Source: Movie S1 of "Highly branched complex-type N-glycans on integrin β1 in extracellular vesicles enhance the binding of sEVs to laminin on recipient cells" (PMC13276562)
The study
The authors alter the N-glycans of small extracellular vesicles (sEVs) from B16 mouse melanoma cells, by enzymes, gene knockout or integrin β1 mutation, and test how the vesicles bind laminin and recipient cells.

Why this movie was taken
It is the unmodified (intact B16) condition. sEVs were incubated for 30 min with a living mouse embryonic fibroblast (iMEF), and the apical surface was filmed. Green: single sEVs carrying a TMR-labelled Halo7 tag (on CD81 in the paper, CD63 in the supplementary caption; unresolved). Magenta: laminin, labelled with antibodies and a blinking dye, as a super-resolution dSTORM movie. Each magenta frame is built from 1002 raw frames (about 5 s, sliding window); each green frame averages 6 raw frames. One merged panel after a title card. Recorded at 33 frames/s, played at 5; clock in seconds. Scale bar 2 µm. Yellow and white arrows were added by the authors to mark selected places.

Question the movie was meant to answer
Where are the sEVs relative to laminin on the cell surface, and how do both behave over time?

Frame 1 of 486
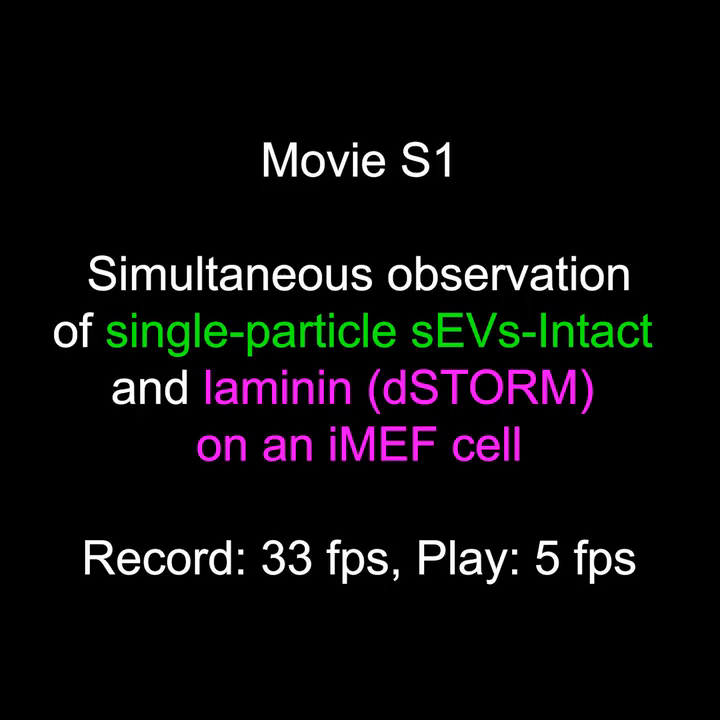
Small extracellular vesicles from melanoma cells are meeting the apical surface of a living fibroblast, and the experiment asks whether they sit on laminin there. The vesicles are membrane-bound carriers, typically about 100 nm across, and the TMR-Halo7 tag on a tetraspanin lets each one be followed as a single particle. Laminin is a large heterotrimeric matrix glycoprotein; in other cells it is held at the surface by receptors such as integrins and dystroglycan, and can assemble into patches or networks. Vesicles carry integrins too, so a laminin-binding β1 integrin on the vesicle could use the fibroblast's laminin as a docking site. N-glycans on β1 integrins are known to affect their folding, activation and ligand binding, which is why the intact vesicles serve as the reference for the altered ones.

After 30 min of incubation, many vesicles have probably already bound, so the movie should test where they reside and how firmly they are held more than first contact. Each laminin image pools about 5 s of blinking, so faster laminin movement will be smeared and some flicker may come from the dye.

This opening frame is only the title card, naming intact vesicles and laminin on an iMEF; it shows no cell, so binding and motion cannot yet be judged.

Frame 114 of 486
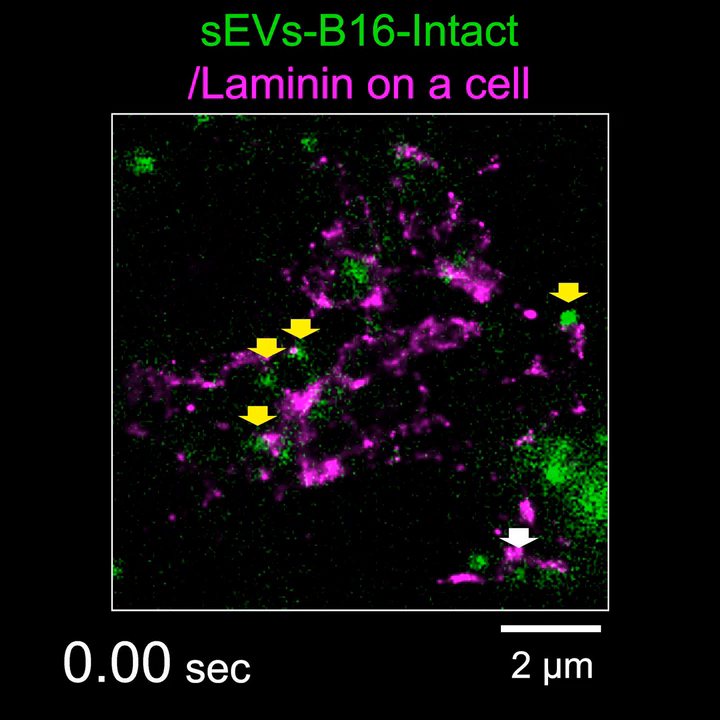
The fibroblast carries laminin on its apical surface as separate patches and branching strands up to a few micrometres long, with bare stretches between them, so any laminin-dependent docking sites for vesicles would be unevenly spread. This is the first data frame (clock 0.00 s), so it shows position, not yet motion. A compact vesicle at one marked site abuts the end of a short laminin strand, its centre within about 0.1 µm of the edge, and an unmarked vesicle caps the tip of a dense laminin patch. Dimmer signals at the other three similarly marked sites lie partly over laminin or up to about 0.2 µm from it. In other tumour vesicles, α6 integrins and the ganglioside GM1 both bind laminin, and vesicles gather near laminin edges on living fibroblasts (PMC12042775), so a similar grip is likely here, but a still image cannot separate binding from chance proximity.

Not every vesicle follows laminin. A bright one lies inside a laminin loop about 0.2 µm from the nearest strand, the dim white-marked one sits in a gap 0.15 to 0.3 µm from laminin, and one near the field's edge has none detectable within micrometres. In comparable movies white marks vesicles judged to be alone (PMC12042775), so this one may be held by something else. The broad, hazy vesicle signals are probably out-of-focus or clustered vesicles, possibly some already internalised. Persistence will be the real test.

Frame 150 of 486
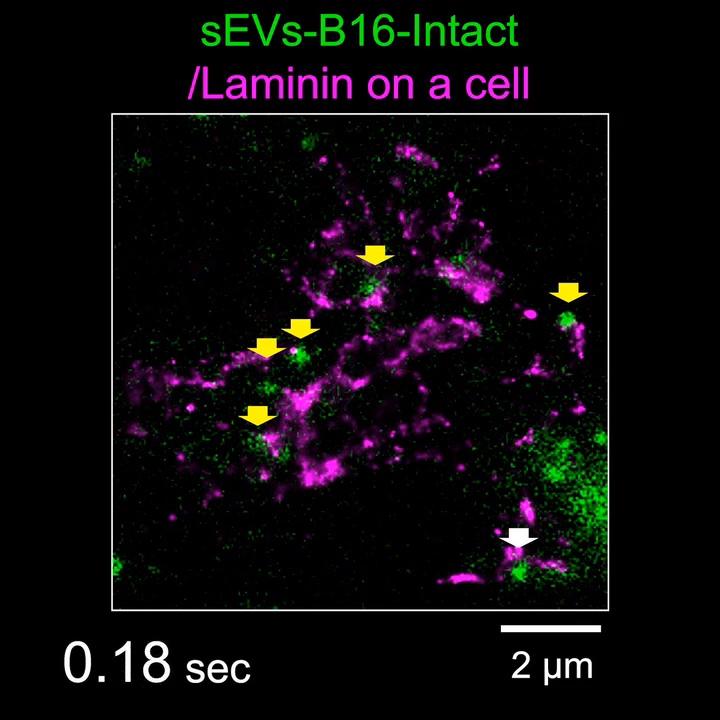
Some vesicles hold their place while others appear to sample laminin briefly. The vesicle at the end of the short laminin strand stays put through 0.18 s, as expected if it is tethered, and signals at the other three originally marked sites also persist, though they are dim and fluctuate.

At the newly marked laminin patch, vesicle signal flares over the laminin at 0.15 s and is weaker and spread out one 30 ms image later. The vesicle inside the neighbouring laminin loop, just over half a micrometre away, dims and shifts toward the patch at 0.12 s and is gone from its place at 0.15 s, so one vesicle probably crossed to the laminin. A freely diffusing 100 nm particle could cover that distance in tens of milliseconds, although a separate vesicle entering focus remains possible.

The white-marked vesicle, in its gap just off laminin, strengthens while a neighbour about 0.8 µm away fades by 0.12 s. Both are visible together through 0.06 s, so they are probably two vesicles, with no transfer needed. The isolated vesicle far from laminin fades, through departure, defocus or bleaching. Laminin's apparent stillness says little yet, because its 5 s windows overlap almost completely.

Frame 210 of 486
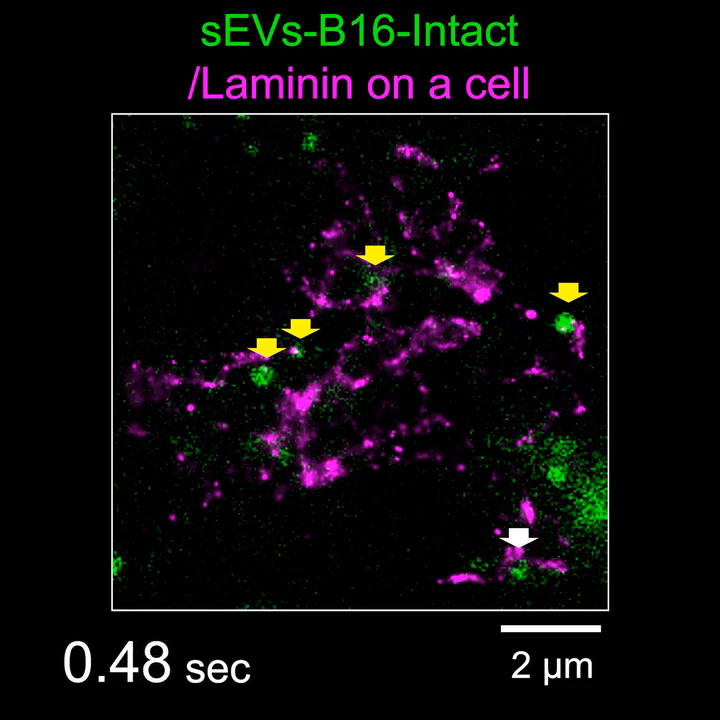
Vesicles stay with laminin for different lengths of time, which suggests contacts of unequal strength. The one at the end of the short laminin strand remains within about 0.1 µm of its starting place through 0.48 s. A free 100 nm particle would wander well over a micrometre in that time, so it is most likely tethered, plausibly by several bonds between its integrins and laminin.

Of the two neighbouring marked vesicles, one becomes brighter and compact, ending roughly 0.3 µm nearer the laminin strand. Much of this retraces an earlier shift the other way, and its net displacement since 0.00 s is only about 0.13 µm, so it is wandering within a confined area, as on a loose tether. The other fades to a remnant beside a laminin spot. Both were visible together beforehand, so this need not be one vesicle hopping between sites.

At the laminin patch below this pair, vesicle signal lasts until 0.36 s, then falls to a third within one 30 ms image, and its mark is removed. Detachment would look like this, but so would defocus or bleaching of the few dyes on one vesicle. The white-marked vesicle brightens to 0.36 s and then dims but remains, still just off laminin. Laminin keeps its overall layout, though overlapping windows still hide fast movement.

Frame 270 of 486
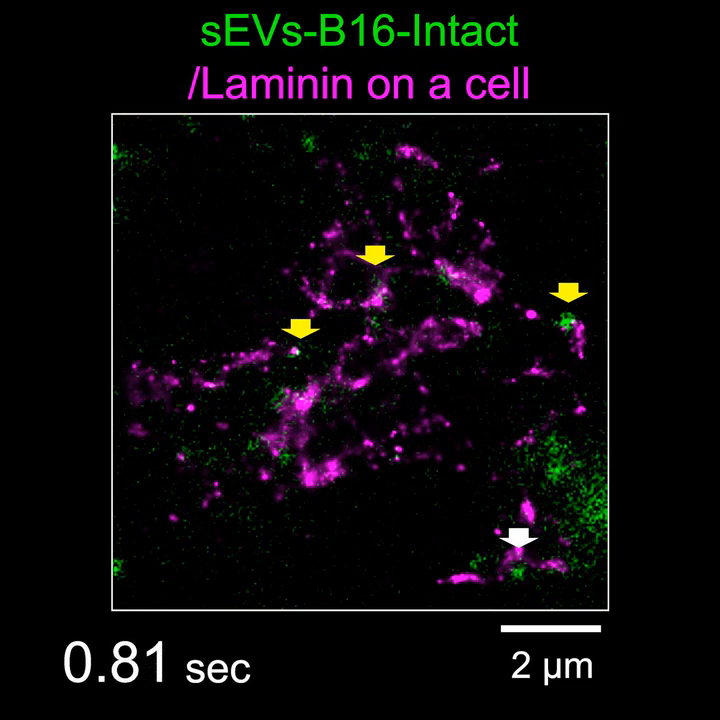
Laminin-associated vesicles fade and reappear at different sites while the strongest tether holds. The vesicle by the short laminin strand keeps its place to 0.81 s, although it dims by about a third from 0.63 s, and the dim signals at the small laminin spot and the white-marked site also persist. Vesicle signal across the field, including the out-of-focus haze, has fallen by about half since 0.00 s, so bleaching now contributes to any slow dimming. The vesicle that had brightened beside the long strand loses more than half its signal in one image at 0.51 s, lingers as a remnant to 0.69 s and then loses its mark. Signal appears at the edge of the large laminin patch about 0.6 µm away at 0.75 s, so it may have hopped there, but a second vesicle coming into focus fits equally well.

At the upper marked site, signal gathers over laminin from 0.69 to 0.78 s, peaking at 0.75 s, then weakens, probably as a tethered vesicle wobbles or a visitor touches and leaves.

Laminin is probably not the only anchor: the vesicle near the upper edge, without detectable laminin, persists. Far from laminin, signal also returns at 0.63 s to within about 0.1 µm of where the isolated vesicle was first seen and holds still to 0.75 s. Another signal about 0.6 µm away is already present at 0.75 s, so these are two vesicles. Laminin's layout is unchanged.

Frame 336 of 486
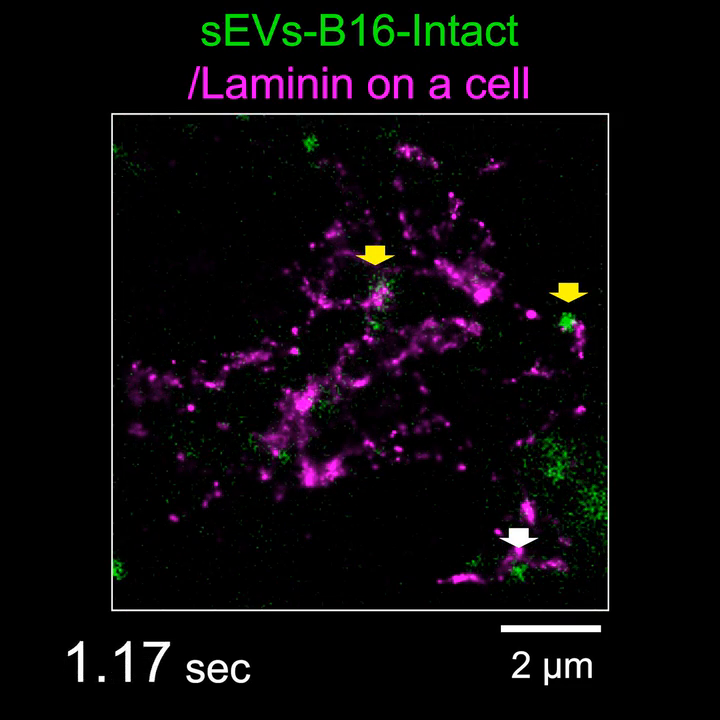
Vesicle contacts with laminin are diverging: one holds, one repeatedly gathers and spreads, and two are lost. The clearest loss is at the tip of the dense laminin patch, where an unmarked vesicle had stayed since 0.00 s. Its signal is intact at 0.87 s, gone one 30 ms image later and does not return by 1.17 s, while the laminin beneath keeps its shape. Neighbouring vesicles do not vanish with it, so the whole field did not shift focus; sudden release or loss of its last few dyes would both look like this.

At the upper marked site, vesicle signal concentrates over the same laminin patch from 0.99 s to a peak at 1.02 s and again at 1.11 s, turning diffuse in between and afterwards. With the earlier flare at 0.75 s, this return to one place suggests a loosely held vesicle moving in and out of focus, rebinding nearby before it can escape, or successive visitors.

The vesicle by the short laminin strand brightens again without leaving its place, so its earlier dimming was not detachment. The white-marked vesicle stays put just off laminin.

At the small laminin spot, the vesicle fades from about 0.90 s and its mark is gone by 0.99 s, through release, bleaching or defocus. The vesicle without detectable laminin near the upper edge persists, again pointing to other anchors.

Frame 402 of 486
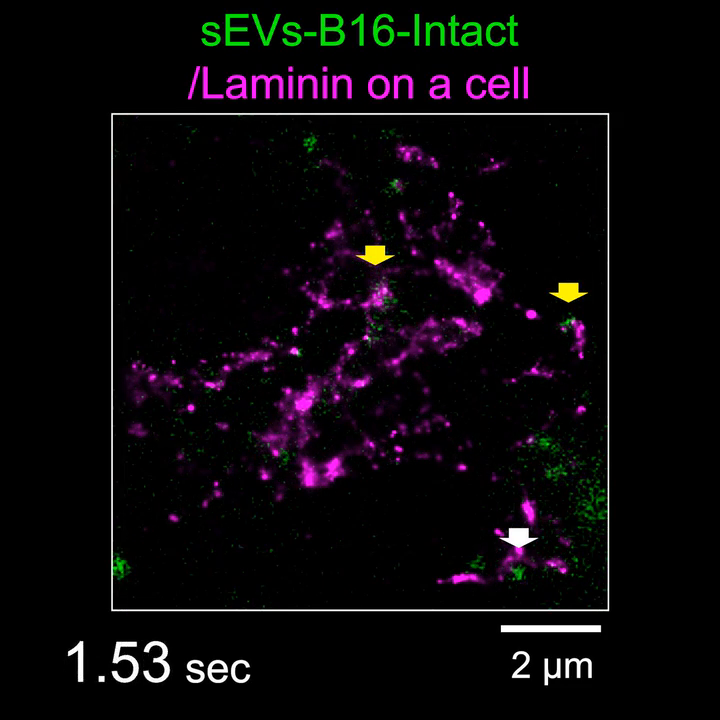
The longest-lasting laminin contact now loses most of its signal. The vesicle at the short laminin strand dims slightly at 1.20 s, is bright again at 1.29 s, then falls to about a third in one image at 1.35 s without any sideways step and remains faint through 1.53 s. Each Halo7 tag binds one dye, and comparable vesicles carry only four or five tagged tetraspanins on average (PMC11903687), so bleaching of a few dyes in quick succession could produce such a drop. Partial release, or a tether letting the vesicle swing out of focus, could also do so. The faint signal still in place means that the vesicle has probably not left. The strand it bordered remains, so nothing shows the laminin leaving with it.

At the upper marked site, vesicle signal stays diffuse around its laminin patch and strengthens again at 1.47 to 1.50 s, in keeping with a loose tether or repeated visits. The white-marked vesicle dims but keeps its place just off laminin. At 1.50 and 1.53 s, new vesicle signal overlies a small laminin spot above the upper site, perhaps a fresh arrival, though two images cannot establish binding. One laminin-free vesicle near the field's side edge has brightened since 1.17 s, so the general dimming is not shared by every vesicle.

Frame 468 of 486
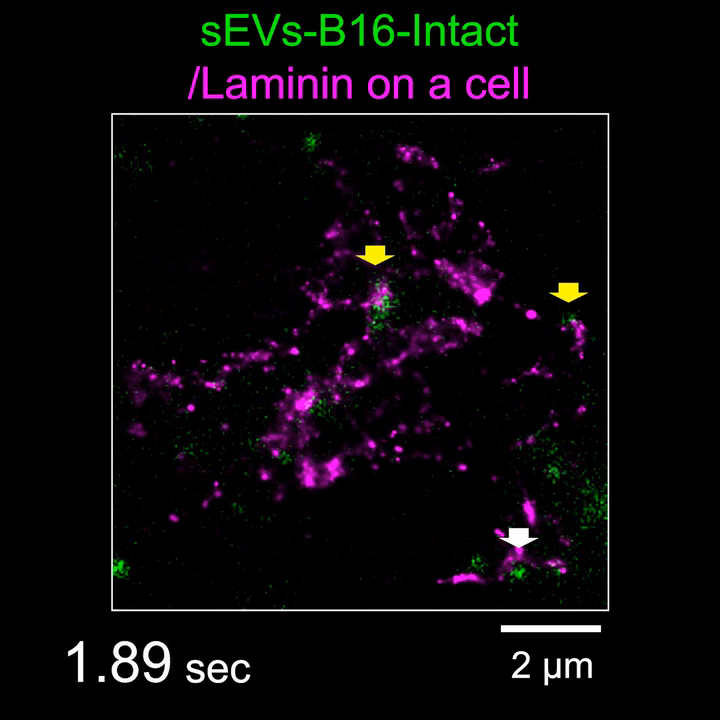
Brief visits to laminin contrast with vesicles that persist in place as dim signals. The vesicle over the small laminin spot above the upper marked site weakens at 1.56 s and is gone by 1.62 s, so it probably touched or passed through focus without binding firmly. Vesicle signal likewise flares over the dense laminin junction at 1.68 s and again at 1.77 s, mostly dispersing by 1.83 s. It also gathers on the short laminin strand beside the white-marked vesicle from 1.68 to about 1.80 s.

At the upper marked site, the vesicle signal stays spread beside its laminin patch, then gathers along the patch's lower edge from 1.80 to 1.89 s. Another return to this patch strengthens the case for a loose tether or local rebinding, although successive vesicles remain possible.

The vesicle at the short laminin strand stays faint but in place, as expected if it is still bound with few working dyes left; a loosened tether could look similar. The white-marked vesicle holds in its gap just off laminin throughout, and the vesicle without detectable laminin near the upper edge also persists. Staying still is therefore not special to vesicles on laminin, so laminin is probably not the only anchor.

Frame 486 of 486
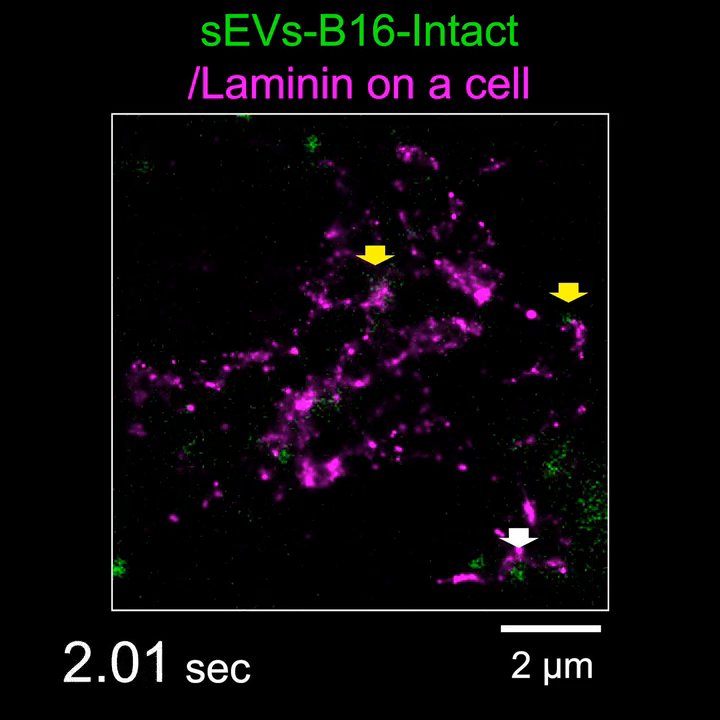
Vesicle signal at the upper marked site moves around its laminin patch without settling. It shifts from the lower edge at 1.89 s to the upper side at 1.95 s, roughly half a micrometre in 60 ms, then thins to a diffuse remnant by 2.01 s. That is too far for a 100 nm particle swinging on one short molecular tether, so brief release and rebinding along the patch, or a second vesicle arriving, is more likely than one fixed tether.

The vesicle at the short laminin strand nearly fades at 1.98 s yet is faintly visible in the same place at 2.01 s, so it has probably not fully left. The white-marked vesicle still sits in its gap just off laminin, as does the laminin-free one near the upper edge.

Over 2 s, then, intact vesicles show both lasting and fleeting signals at laminin, often at its edges. The out-of-focus vesicle haze has lost about three quarters of its brightness, so bleaching limits how far a fading signal can be read as release. Laminin itself barely shifts: its structures stay within about 20 nm between the first and last images, whose 5 s windows share about 60% of their frames, so it is no fast-moving carrier on this timescale. This movie alone cannot show that integrin β1 or its N-glycans mediate the contacts.

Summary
Melanoma vesicles lie on and around a fibroblast surface where laminin forms separate patches and strands. Their integrins probably grip this laminin, perhaps helped by the ganglioside GM1, since both bind laminin in other tumour vesicles (PMC12042775); this movie shows only position and persistence. At 0.00 s several vesicles lie within about 0.2 µm of laminin. The one at the end of the short strand keeps its place, dims near 0.8 s, recovers, then drops to a third in one image at 1.35 s and stays faintly visible to 2.01 s. A vesicle on the tip of a dense patch holds for 0.87 s and vanishes within 30 ms. Signal beside the long strand is lost by about 0.7 s and at the small laminin spot by about 0.96 s. At the upper patch, signal gathers repeatedly (0.15, 0.75, 1.02, 1.11, 1.80 to 1.89 s), probably as vesicles rebind or successive ones visit. The white-marked vesicle persists 0.15 to 0.3 µm off laminin. Vesicle haze loses about three quarters of its brightness in 2 s, so bleaching competes with release as the cause of any fade. Laminin keeps its layout.

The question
Partly answered. Many intact vesicles lie beside or partly over laminin, often at its edges, and some stay for most or all of 2 s, while others flicker within tens to hundreds of milliseconds. As a rough check, 10 or 11 of 14 bright vesicle sites lie on laminin or within 0.15 µm of it, although such ground makes up only about two fifths of the area the laminin spans. The numbers are small, successive images are not independent, and dense laminin carries some constant vesicle-channel signal, so this favours association without proving it. Several vesicles persist without laminin, including the white-marked one; in comparable movies white marks vesicles judged to be alone (PMC12042775). Fading cannot be used to time release: comparable vesicles carry only four or five tags (PMC11903687), and off-laminin vesicles in the companion movies also fade. Laminin shifts by no more than about 20 nm between first and last images, though faster jitter is averaged away. This movie alone cannot show that integrin β1 or its N-glycans are responsible.

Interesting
Vesicles often sit at laminin ends and edges rather than over dense centres, as at the short strand and the dense patch's tip. Earlier work on living fibroblasts found the same enrichment within about 0.15 µm of laminin edges (PMC12042775). Edges may expose more binding sites, or antibodies may block the interior. Confidence is moderate; repeat with sparse or non-blocking laminin labels and many cells.

Vesicles also hold still without laminin: one near the upper edge and the white-marked one last 2 s. Fibronectin is a weak candidate, because several kinds of tumour vesicle barely bind it (PMC12042775). Proteoglycans, unlabelled laminin, another membrane receptor or bare glass remain. Persistence is fairly certain, cause unknown; add a membrane marker and block or digest each ligand.

Signal returns to the same places at the upper patch, but also at a spot over 3 µm from laminin (0.00 to 0.15 s, then 0.63 to 0.75 s, within about 0.1 µm). Return alone therefore does not prove laminin rebinding; one vesicle moving through focus could do it. Confidence is low; use three-dimensional tracking, a more photostable dye and two-colour vesicle mixtures, then compare β1-deficient vesicles.

